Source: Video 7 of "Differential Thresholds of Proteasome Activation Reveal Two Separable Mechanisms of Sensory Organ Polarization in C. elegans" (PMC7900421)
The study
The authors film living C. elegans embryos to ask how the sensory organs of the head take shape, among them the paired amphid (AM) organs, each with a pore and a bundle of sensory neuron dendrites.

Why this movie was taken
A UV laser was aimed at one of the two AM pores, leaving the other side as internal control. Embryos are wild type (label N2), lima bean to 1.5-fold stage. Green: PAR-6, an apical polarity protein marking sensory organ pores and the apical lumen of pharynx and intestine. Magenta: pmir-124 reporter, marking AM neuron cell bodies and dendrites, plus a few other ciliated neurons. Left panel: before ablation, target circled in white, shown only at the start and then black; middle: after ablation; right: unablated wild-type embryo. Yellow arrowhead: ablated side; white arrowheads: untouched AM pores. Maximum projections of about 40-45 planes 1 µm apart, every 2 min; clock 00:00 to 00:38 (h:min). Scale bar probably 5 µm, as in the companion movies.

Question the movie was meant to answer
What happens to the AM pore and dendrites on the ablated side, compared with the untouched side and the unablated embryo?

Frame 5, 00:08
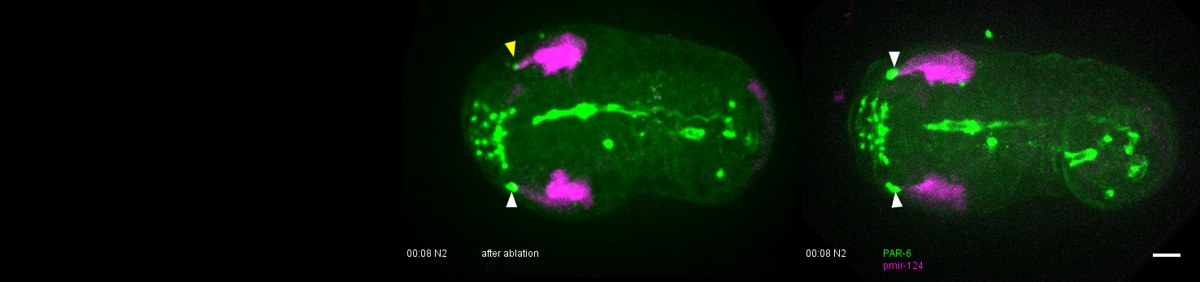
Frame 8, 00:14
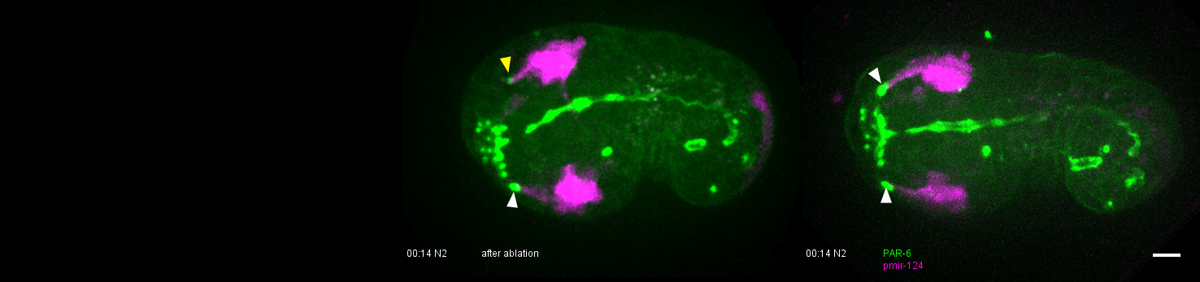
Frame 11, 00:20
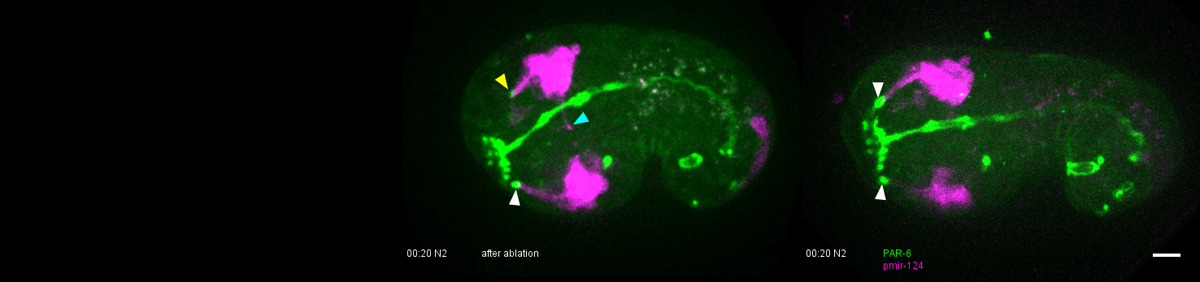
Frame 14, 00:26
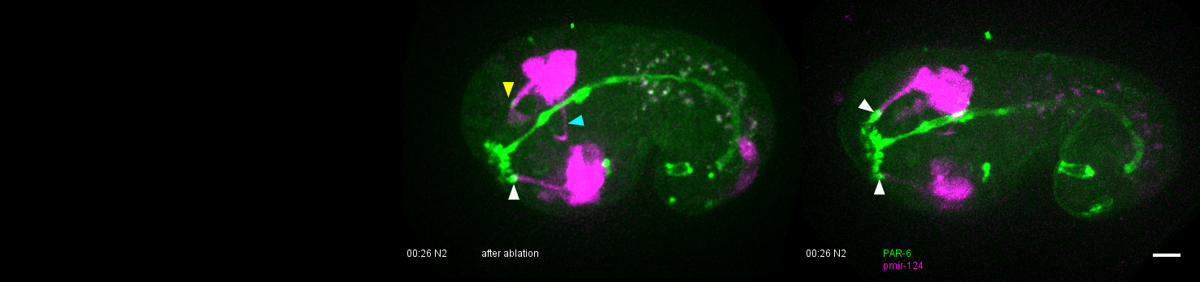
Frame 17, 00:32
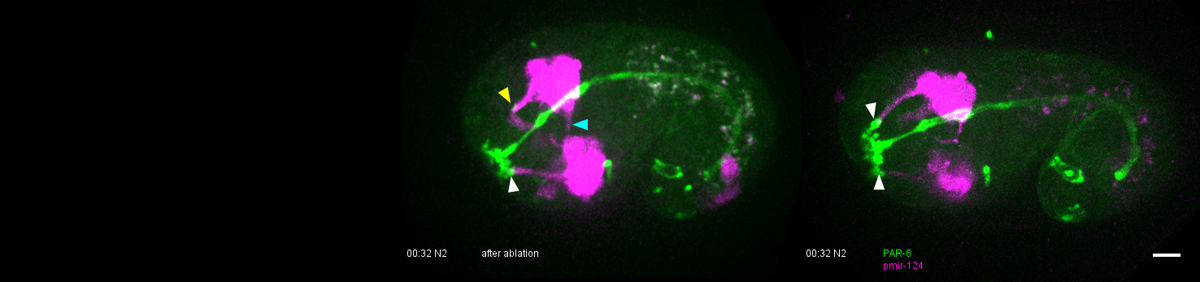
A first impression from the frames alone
The mouth region ends off-centre, next to the intact amphid and away from the destroyed one. Seen: at 00:00 the head foci and pharynx front lie about midway between the two amphids. From about 00:08 to 00:20 the foci and the lumen tip come to lie beside the untouched pore, the ablated tip is left several µm away, and the pharynx tilts by about 30 degrees. In the unablated embryo the foci stay roughly midway between the two pores and the pharynx tilts less. Inference: the two amphid pores and their tissue may normally pull or hold the mouth in balance, so losing one lets the intact side draw the nose foci toward it. The notes credited rolling of the head. But the two neuron clusters move in opposite directions, and the compact PAR-6 spot behind the pharynx (probably the excretory lumen) hardly shifts, so simple rolling may not be enough. Only one operated embryo is shown.

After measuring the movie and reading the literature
Mouth looks off-centre because one amphid stays behind
After one amphid pore is burned, the future mouth seems to shift toward the intact side, but unoperated embryos show a similar shift and tilt as they roll onto their side, and the destroyed side simply fails to catch up.

What cannot be tested comes first: there is one pore-ablated embryo, no sham hit, no opposite-side ablation and no depth data. Whether losing one amphid makes the other pull the mouth is therefore not decided by this movie. The question is whether anything here calls for it.

The picture is there. In 1 of 1 operated embryos the nose foci pass from 0.57 to 0.68 of the way from the ablated tip to the intact pore by frame 14 (0.88 by hand at frame 20), and the pharynx tilts from 2 to about 33 degrees. In 2 of 2 measured unablated embryos the foci stay about mid-way between their pores.

Most of this is accounted for by two ordinary events. First, the destroyed tip stays behind, 55-67 px from the foci (frames 8 to 13), while the intact pore closes 60, 47, 35, 29 px, parallel to the control's lower pore at 70, 52, 40, 33. Second, tilt and drop of the mouth come with normal bending and rolling: an unablated embryo in Video_6 reaches 31 degrees and a mouth 5.8 µm off the neuron-cluster midpoint, like the operated embryo's 5.9 µm. Two further unablated embryos tilt by eye (Video_4 top row, Video_8 control). The control beside the operated embryo merely rolls less (proxy 11.7 v 15.9 µm). The authors' Video S13 legend notes turning sideways.

Measurements against this reading are as follows. At matched roll the operated embryo's mouth remains 2.0, 1.1, 1.5, 2.3 and 2.1 µm further off than the adjacent control's. At equal cluster separation it is also larger than in Video_6 (5.6 v 3.8 µm). At frame 20 the intact pore is nearer than in the control (12 v 20 px). But the excess is present when roll is least, right after ablation, and does not steadily grow, as a progressive pull would predict. Starting pose, individual variation or immediate recoil could give it; I cannot separate them.

The source paper prints this embryo (Figure 4B), a similarly tilted unablated one (4A), and plots both pores' distances to the mouth in five embryos (4D). It holds that other pores are positioned independently of the amphids. PMC7544503 attributes head involution to the retracting pharynx, with amphid neurons not taking part.

Seen: a lagging tip and a normal tilt. Inferred: roll as cause. Untested: traction. The finding scores low; a small true pull is left at about 8%.

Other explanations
(a) The intact amphid or its epidermis pulls the mouth once the opposing pore is lost. For: 1.1-2.3 µm excess at matched roll; 12 v 20 px at f20. Against: the excess exists at the first post-ablation frame and does not steadily grow; a large offset also develops in unablated Video_6. Needs opposite-side ablation, not available. About 8%.
(b) Immediate recoil or wound damage at the burn. For: excess present at the first post-ablation frame, no sham. Against: foci converge normally and the single before-ablation panel looks similarly placed by eye; not measured. About 7%.
(c) Tracking or display artefact. For: merged late foci defeat automatic tracking. Against: early trend is smooth and visible. About 3%.
The first reader's argument against rolling fails: the clusters approach each other in 2 of 2 measured unablated embryos, and the compact spot is not fixed; it moves down 27 px (operated) and 29 px or more (control) while the lumen moves up.

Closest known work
PMC7900421 (source, passages and figures opened): nearest. Same embryo, both pore-to-mouth distances plotted. Left as new: only mouth position against body midline, which is unproved.
PMC6400498 (passages opened): amphid dendrite tips attached to migrating epidermis and stop where it stops; same towing, different perturbation (elt-1 RNAi), no mouth shift in passages read.
PMC7544503 (passages opened): head involution driven by retracting pharynx, amphid neurons not taking part, pharyngeal surface tilting; no amphid ablation in passages read.
PMC4395870 (abstract only): pharynx pulls on anterior epidermis; different setting.
PMC1904197 (abstract only): twisted pharynx mutants; different.

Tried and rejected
Automatic pore tracking fails after f15 (operated) and about f14 (unablated); replaced by hand marks or dropped. The f1 ablated-tip peak was mis-set. Pharynx tilt in Video_6 after f27 and in the unablated panel late on is unreliable. Mouth height in the embryo box was rejected because the box met the crop. My earlier single-pair roll match (1.1 v 0.9 µm growth) is replaced by the full match in a check, which is less favourable: a standing excess of 1.1-2.3 µm. Video_1 was first counted as a separate control; it is the Video_6 embryo. The roll proxy could not be measured in Video_6, which starts dorsal side up. The offset in frames 18-20 could not be measured because clusters merged. Literature searches for a mouth shift after unilateral ablation returned nothing pertinent.

